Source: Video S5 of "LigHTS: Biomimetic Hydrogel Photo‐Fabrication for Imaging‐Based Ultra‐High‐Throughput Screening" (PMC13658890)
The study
The authors use UV light to make thin, soft gelatin-methacrylate (GelMA) hydrogels, flat or with surface microgrooves, directly on the glass bottom of multiwell plates, and test how human cells behave on them.

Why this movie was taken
It is part of the migration assay comparing substrates. HT1080 human fibrosarcoma cells stably express fluorescent reporters; the tubulin signal (RFP) is shown in gray. Three panels, as labelled in the frames: grooved gel (left), flat gel (center), glass coated with fibronectin (right). The grooves have a 40 µm pitch (20 µm lines, 20 µm spacing) and, by the analysis convention, run vertically; they are not themselves labelled in the image. Outlines around cells are automatic segmentation masks (Cellpose); coloured lines are the linked cell trajectories (LapTrack). Colour identifies a track only and is not a measurement. Spinning-disk confocal, 20x objective, one image every 15 min for 12 h; clock in minutes (0 to 720). A scale bar is drawn in each panel; its length is not given in the available caption text.

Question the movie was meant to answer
How do the cells move on each substrate, and does the surface make a difference to their migration?

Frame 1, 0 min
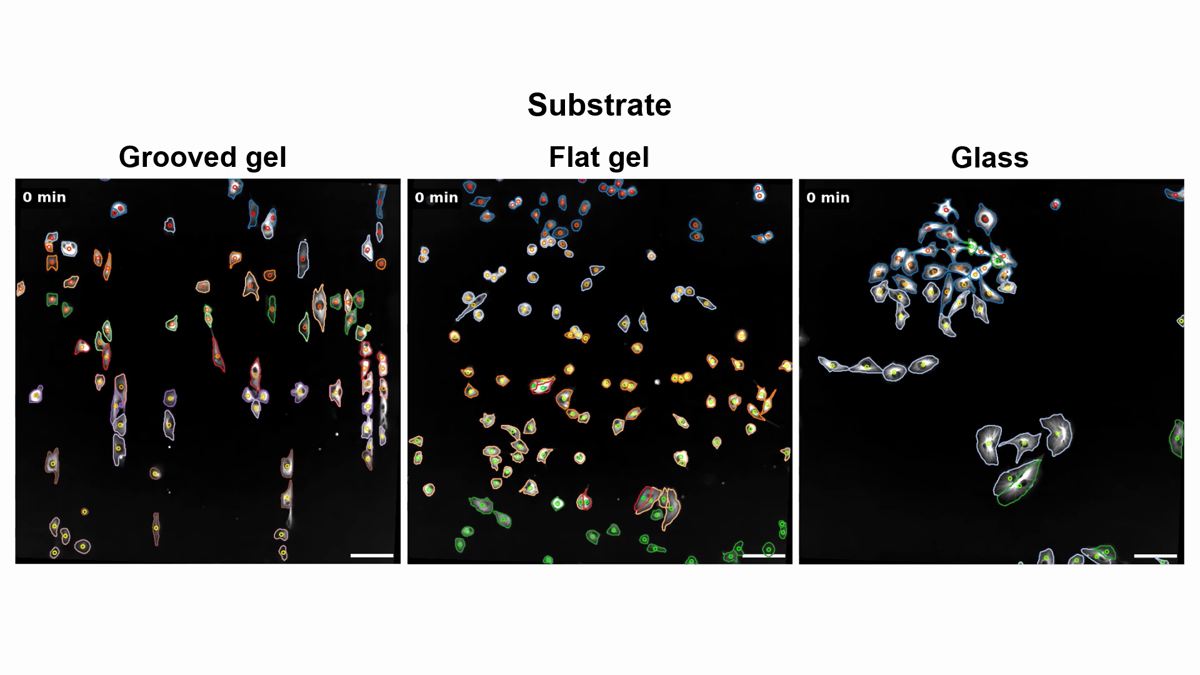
HT1080 cells are fibrosarcoma cells that usually crawl as single mesenchymal cells. Actin pushes out the front, integrins grip the matrix, and actomyosin pulls up the rear. Microtubules, reported here by RFP-tubulin, help keep a front–rear axis by directing transport and adhesion turnover; they fill the cytoplasm and leave the nucleus as a dark hole. GelMA keeps gelatin's integrin-binding sites but is soft, whereas fibronectin-coated glass is rigid and adhesive. The experiment asks whether grooves channel migration by contact guidance, and how a soft flat gel compares with glass.

The cells already differ by substrate before any track exists. On the grooved gel many are elongated along the groove axis, and several sit in single files, so topography has probably constrained adhesion and shape already, although settling into the grooves could also line them up. On the flat gel most cells are small and rounded or short and polygonal, and the few elongated ones share no axis, which fits limited spreading on a soft surface; recent attachment or mitotic rounding could contribute. On glass the cells are broader and angular, gathered in a cluster, a short chain and small groups, so neighbours may affect their movement. Alignment does not yet show directed migration.

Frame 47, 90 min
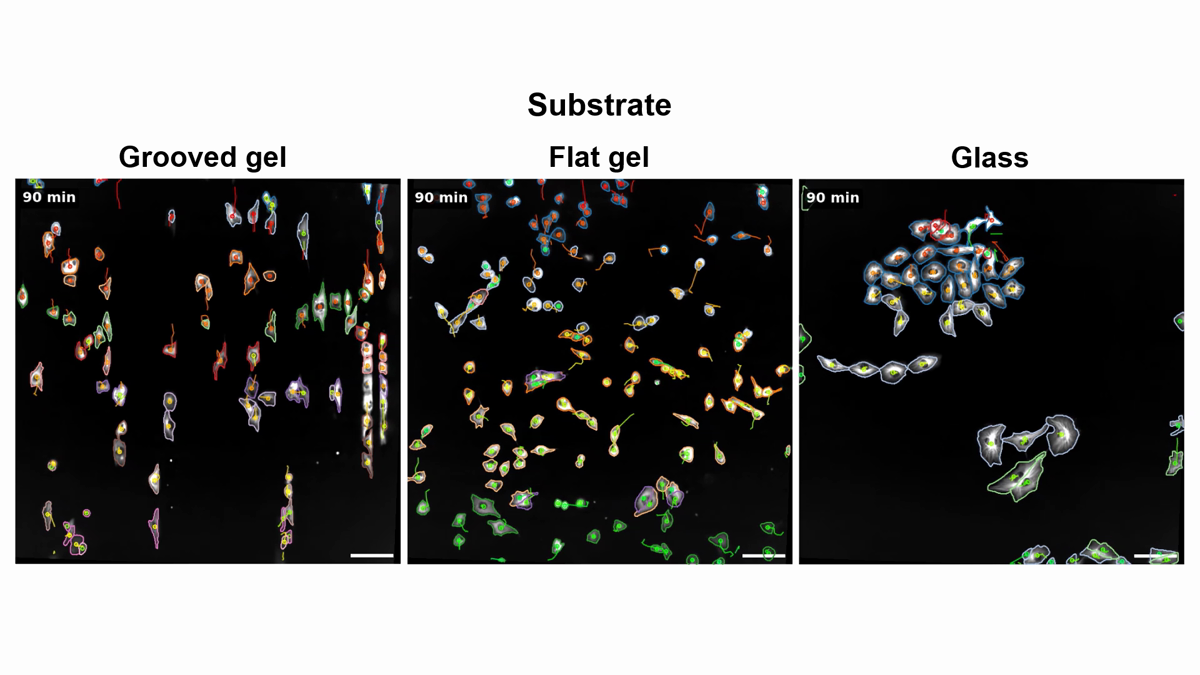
The cells are now migrating, and the substrates differ in both direction and distance. On the grooved gel, most visible displacements run along the grooves, and an isolated rounded cell has spread along that axis, which supports contact guidance of both protrusion and movement. Progress is uneven: the packed files hardly advance, probably because neighbours block both ends, and a few cells still extend across the axis.

On the flat gel, paths point in many directions, some several cell lengths long, so the limited spreading noted earlier has not meant poor motility. Weak adhesions that release easily could explain this, though crowding makes some long track links uncertain. One bright, rounded cell there becomes a separating pair, most likely a division.

On glass, the chain and large spread cells barely move, and the cluster mostly rearranges locally. Strong adhesion or cell–cell contact could hold them; these frames cannot separate the two.

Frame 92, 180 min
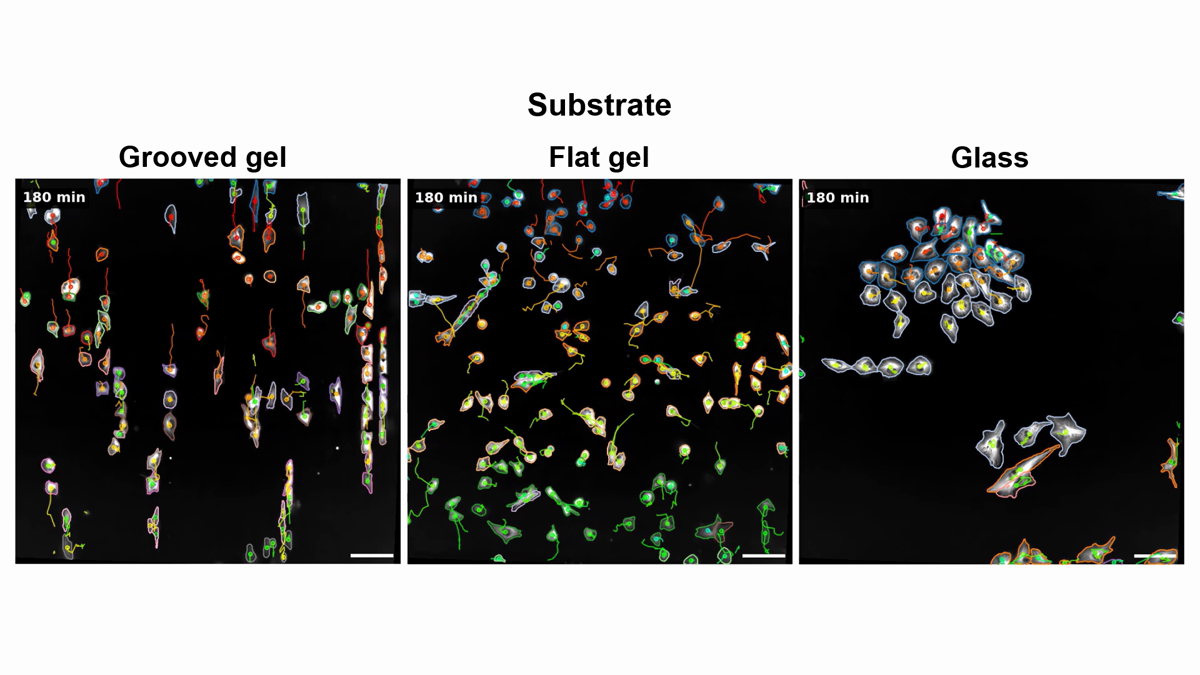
Contact guidance is holding on the grooved gel. Most growing paths extend along the grooves in both directions, so the topography sets an axis without choosing a way along it. In one packed file, the end cell pulls away into free groove and the cells behind it follow more slowly, so the file is stretching out. Neighbours that block until space opens would give that order, though cell–cell adhesion could also hold the inner cells. In a shorter file, several cells round up between about 90 and 135 min and reappear as smaller adjoining bodies by 180 min, so division is probably adding cells within the groove. A few sideways links remain.

On the flat gel, headings stay mixed. One diagonal group draws out into a head-to-tail stream, so cells can align locally without grooves, probably through contact with each other or shared tracks. The rounded pair seen earlier has respread and elongated, strengthening the case for division.

On glass, cells reshape more than they travel. A broad body with two nuclei either side of one bright band of microtubules, outlined as two, stretches into a spindle; it may be a single binucleate cell. A bridging cell withdraws from one neighbour and compacts. The cluster stays together but has widened by nearly a fifth since 0 min, so its edge cells creep outward; the chain barely moves. Strong adhesion and cell–cell contact remain possible causes.

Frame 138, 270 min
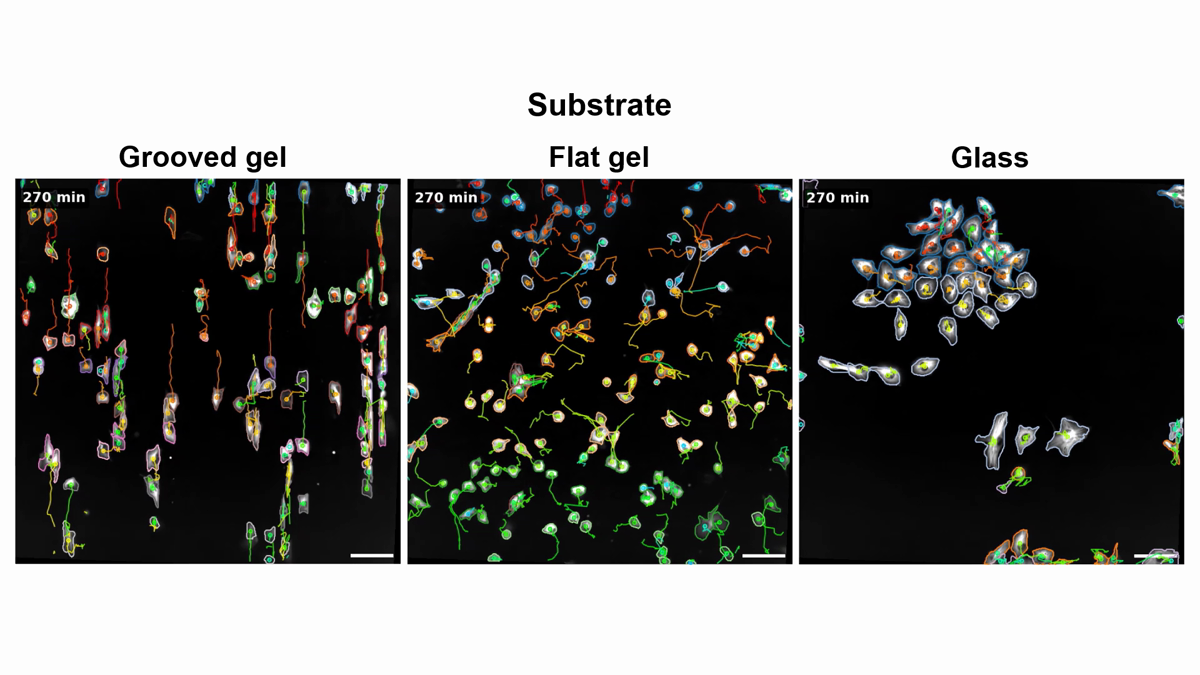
On the grooved gel, contact guidance is turning into stop-and-go travel. A cell with open groove ahead runs lengthwise until it reaches a group. The packed files are slow rather than frozen: a gap opens inside one as its outer part drifts into free groove, and another lengthens from one end while its other end stays fixed. Files therefore seem to loosen from their open ends, which fits blocking by neighbours. A row of compact cells lying across several grooves stays put, so those cells may be weakly polarized or held by sideways contacts.

On the flat gel, elongation looks reversible. Several stretched cells among the loosely scattered ones shorten into compact or star-like shapes, while the diagonal stream stays extended. Without an imposed axis, a cell probably loses its polarity easily unless neighbours stabilize it. Some long straight links may be tracking errors.

On glass, the chain's end cell separates as a partner stretches, so those contacts can break. The two-nucleus spindle collapses by 255 min into one bright ball that leaves thin strands behind. Mitotic rounding fits best, because cells entering mitosis dismantle their adhesions and leave retraction fibres [PMC9106588]; simple retraction or damage remain possible. The cluster holds together while its edge keeps creeping outward.

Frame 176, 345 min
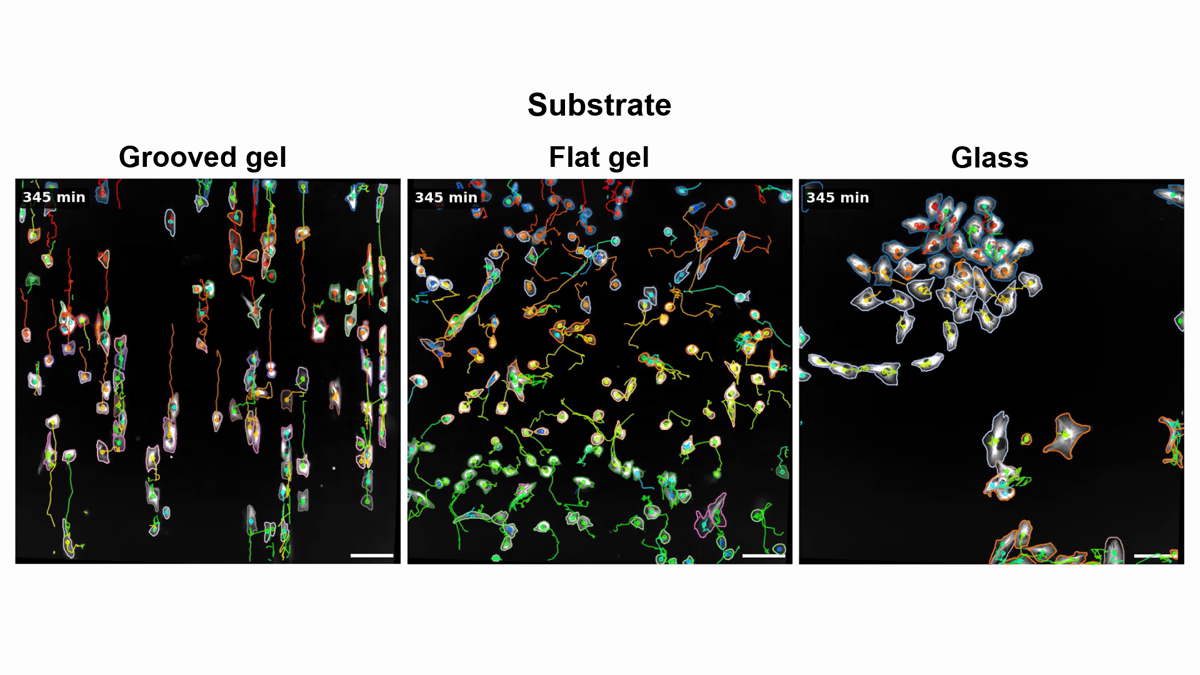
On the grooved gel, contact guidance persists, and division probably now interrupts it. Free cells keep advancing along neighbouring grooves in opposite directions, while the packed files lengthen only slowly and the sideways row stays nearly in place. One cell that had run down its groove into a group rounds up, then appears as a small, bright pair, probably daughters. Its earlier stop may therefore have been partly preparation for mitosis, not only blocking. Another cell becomes thin and branched at an angle to the grooves, so guidance biases polarity without fully confining it.

On the flat gel, the cell at one end of the diagonal stream pulls away while the rest stay aligned, so local contacts only temporarily hold cells together. Two elongated neighbours shorten and round, again showing weakly maintained polarity, though mitosis is possible.

On glass, the rounded two-nucleus cell has divided. It appears as three small bodies at 300 min, which respread beside each other by 330–345 min as at least three cells. Three at once suggests a multipolar division, which is known in binucleate cells, more so when p53 is defective [PMC3208627], though overlapping outlines leave the number uncertain. A different cell, the small bridging one, pulls in its processes and is a tiny ball by 330–345 min, probably rounding for mitosis. The chain lengthens, and its separated end cell stretches toward the cluster's edge while the cluster holds.

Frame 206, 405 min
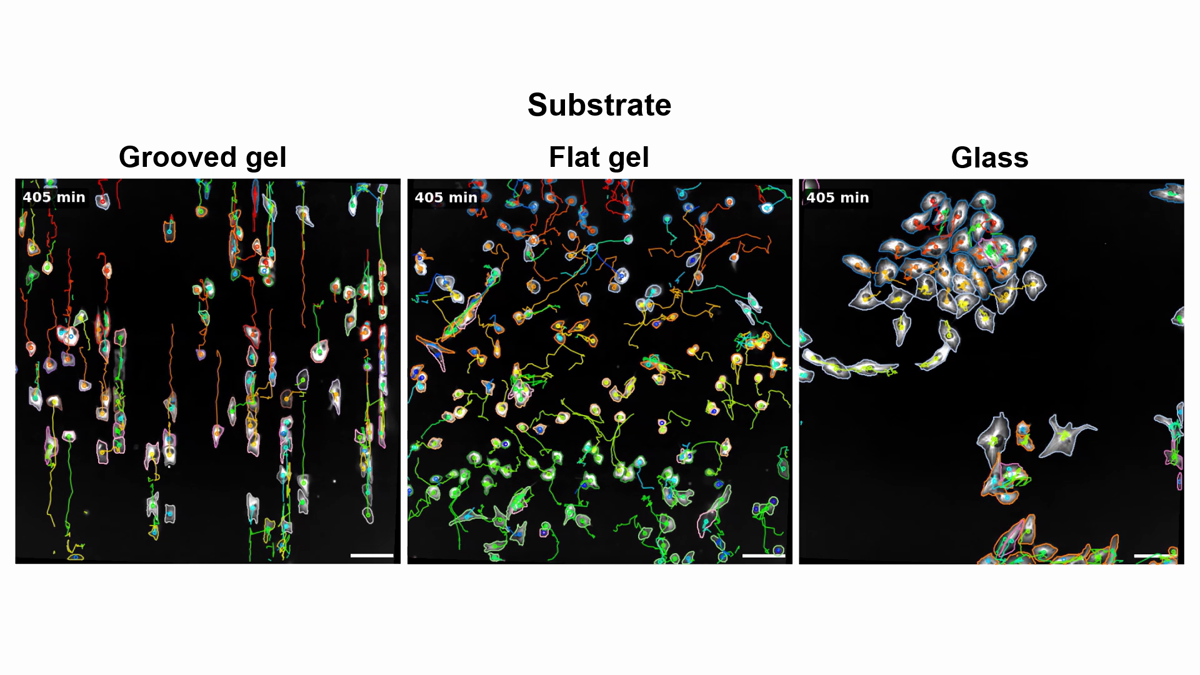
On the grooved gel, guidance now recaptures a cell that had strayed from the axis. The thin, branched cell withdraws its angled processes, compacts and advances down its groove, so side branches are probably exploratory and the front with the best support along the groove wins. A large, bright cell also creeps lengthwise. The bright pair seen at 345 min lines up along its groove as two distinct bodies, which supports division. The packed files lengthen slowly from their free ends.

On the flat gel, polarity keeps switching: some stretched cells round up as others elongate along unrelated axes. The diagonal stream persists. One small, round cell becomes a touching pair, probably a division, so proliferation adds to the crowding.

On glass, the small bridging cell completes a division. It stays a tiny ball to 360 min, becomes a touching pair by 375 min and respreads as two adjoining cells by 405 min. Its collapse was therefore mitotic rounding, reversed as the daughters rebuild adhesions. The chain's separated end cell reaches an outlying cell of the cluster and the two line up in contact. The cluster stays together, though it is now about 40% wider than at the start, so its rim has spread slowly outward. A broad cell narrows into a star with long processes.

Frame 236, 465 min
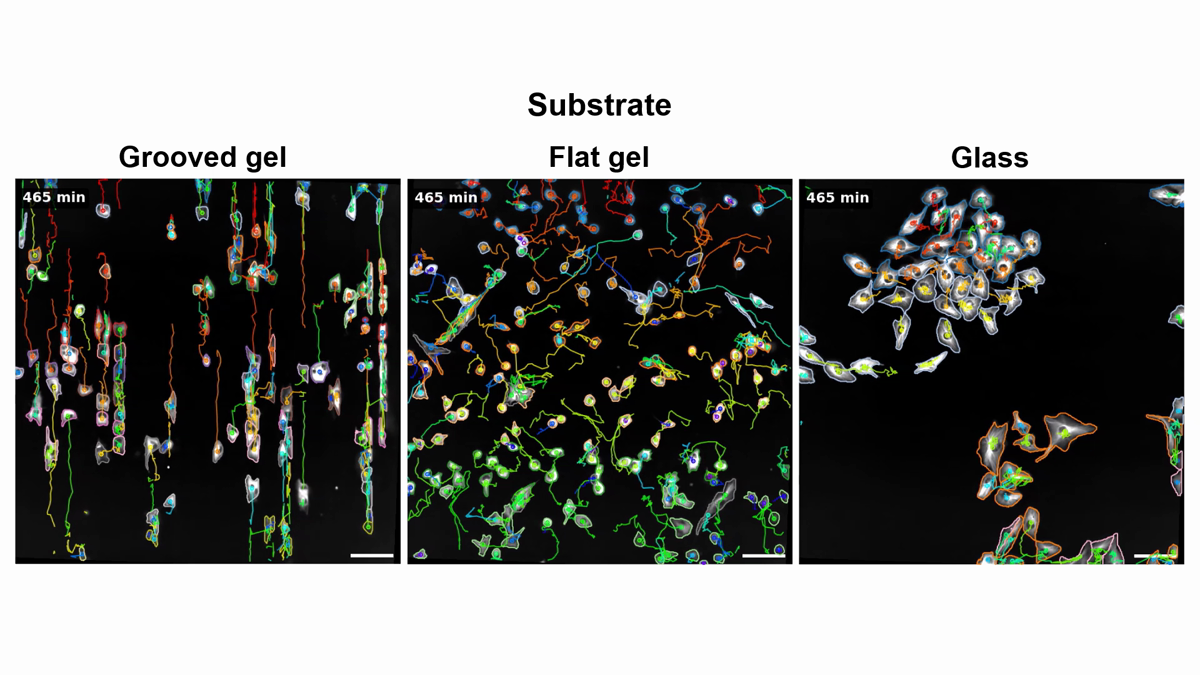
On the grooved gel, division joins guided migration. An isolated cell stays put, rounds up by 435 min and becomes a small touching pair lined up along the groove by 465 min. The confined mother probably oriented its spindle along its long axis, though one pair proves no bias. The large, bright cell advances about a body length down its groove. One packed file pushes its end cell further into free groove, while the other files and the sideways row change little.

On the flat gel, the diagonal stream stays aligned. Near the lower edge, two broad, faint cells lie end to end and overlap until they look like one large oblique shape. A soft surface therefore doesn't prevent broad spreading in every cell, and contact again seems to align neighbours.

On glass, the chain's end cell loses contact with the cluster's outlying cell and again stands alone as a spindle, so that contact was brief. Several cluster cells become more angular and gaps open at its upper edge, hinting at loosening without dispersal. The star-shaped cell broadens into a triangle. The bridging cell's two daughters now sit apart as small cells with their own thin processes, so they have resumed interphase spreading within about an hour and a half of separating.

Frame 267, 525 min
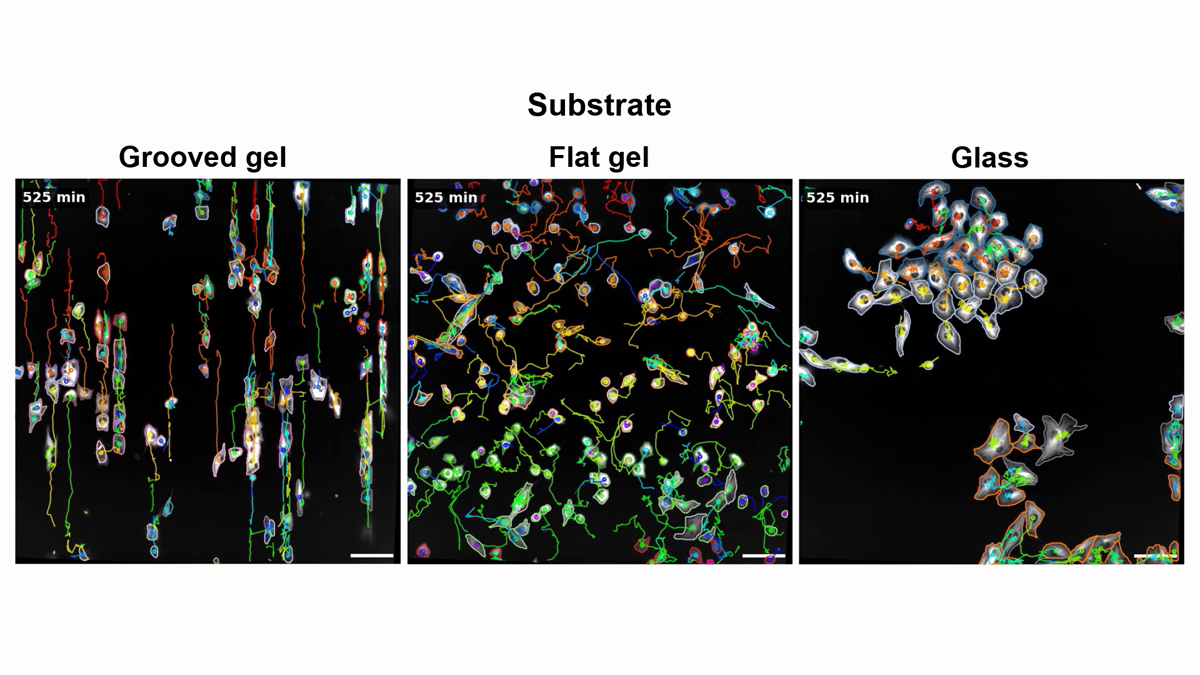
On the grooved gel, contact guidance also builds the packed files. A free cell beyond the end of one travels along its groove, meets the last cell by about 510 min and stays there. Files can therefore grow by guided collision, and adhesion or simple blocking could then hold the newcomer. The large, multi-lobed bright cell stops beside its neighbours, and small bodies appear in the sideways row, probably from division. The isolated cell's pair persists to 495 min, then is outlined as one bright, spreading body. Division remains likely, with the sister overlapping or out of focus, but failed cytokinesis is possible.

On the flat gel, the oblique shape resolves into two separate cells, and a neighbouring cell spreads broadly. The diagonal stream remains aligned, again suggesting that contact stabilizes orientation.

On glass, the cluster's lower cells spread into broad polygons and its outline shifts slightly, but it does not disperse. The chain's detached spindle collapses to a small ball by 510 min, and a cell at the cluster's margin does the same. Two cells here have already rounded and then divided, so mitotic rounding is likelier than damage. The triangular cell and a broad neighbour redraw their edges while staying nearly in place, so protrusion there still yields little travel.

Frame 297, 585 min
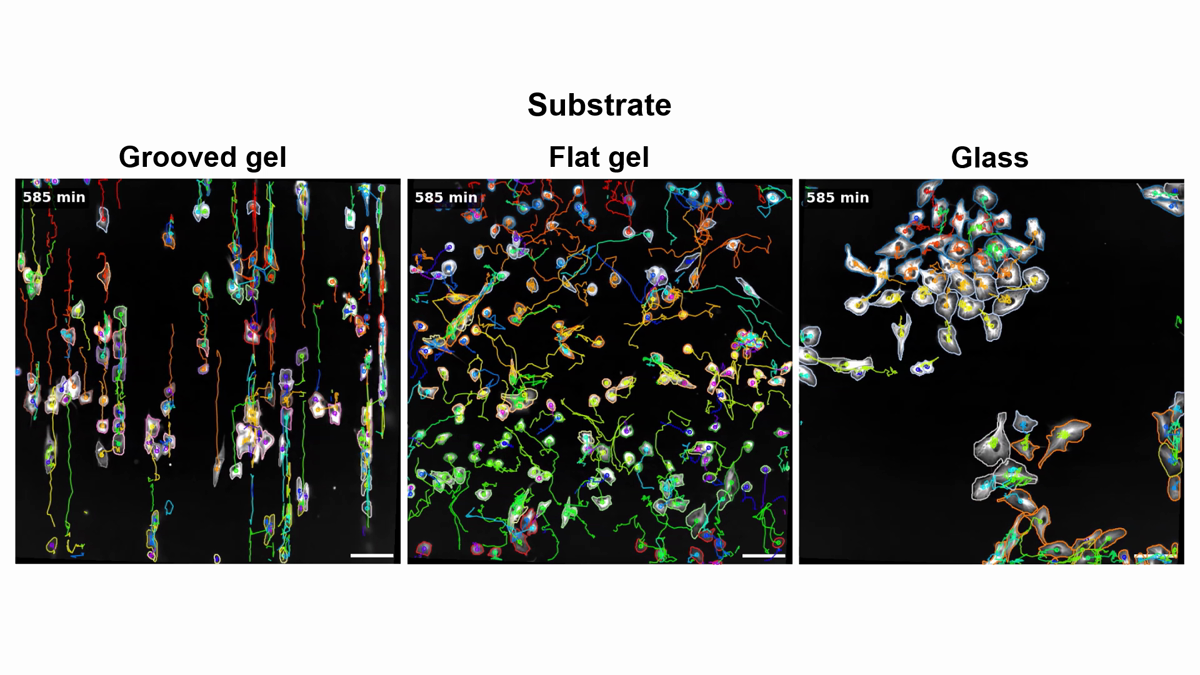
Contact guidance on the grooved gel releases cells from groups as well as feeding files. One cell at the edge of the upper group moves about a body length along its groove and now stands apart, so its contacts were breakable. One packed file goes on lengthening from its free end. The bright central group instead shortens along the groove and spreads sideways into an irregular mass, so contacts or crowding probably outweigh topography there.

On the flat gel, the diagonal stream remains aligned and slims, while paths elsewhere keep turning.

On glass, the two balls seen at 525 min prove to be dividing cells. The chain's detached cell becomes two adjoining bodies by 540–555 min and both enlarge by 585 min, and the rounded cell at the cluster's margin gives a pair by 540 min. Daughters respread where the mother rounded, so division adds cells here without adding travel. The triangular cell draws into a broad body with a long, thin tail. It has polarized, but probably strong rear adhesion delays retraction and its net advance is small. The cluster holds together, though some cells along one side narrow.

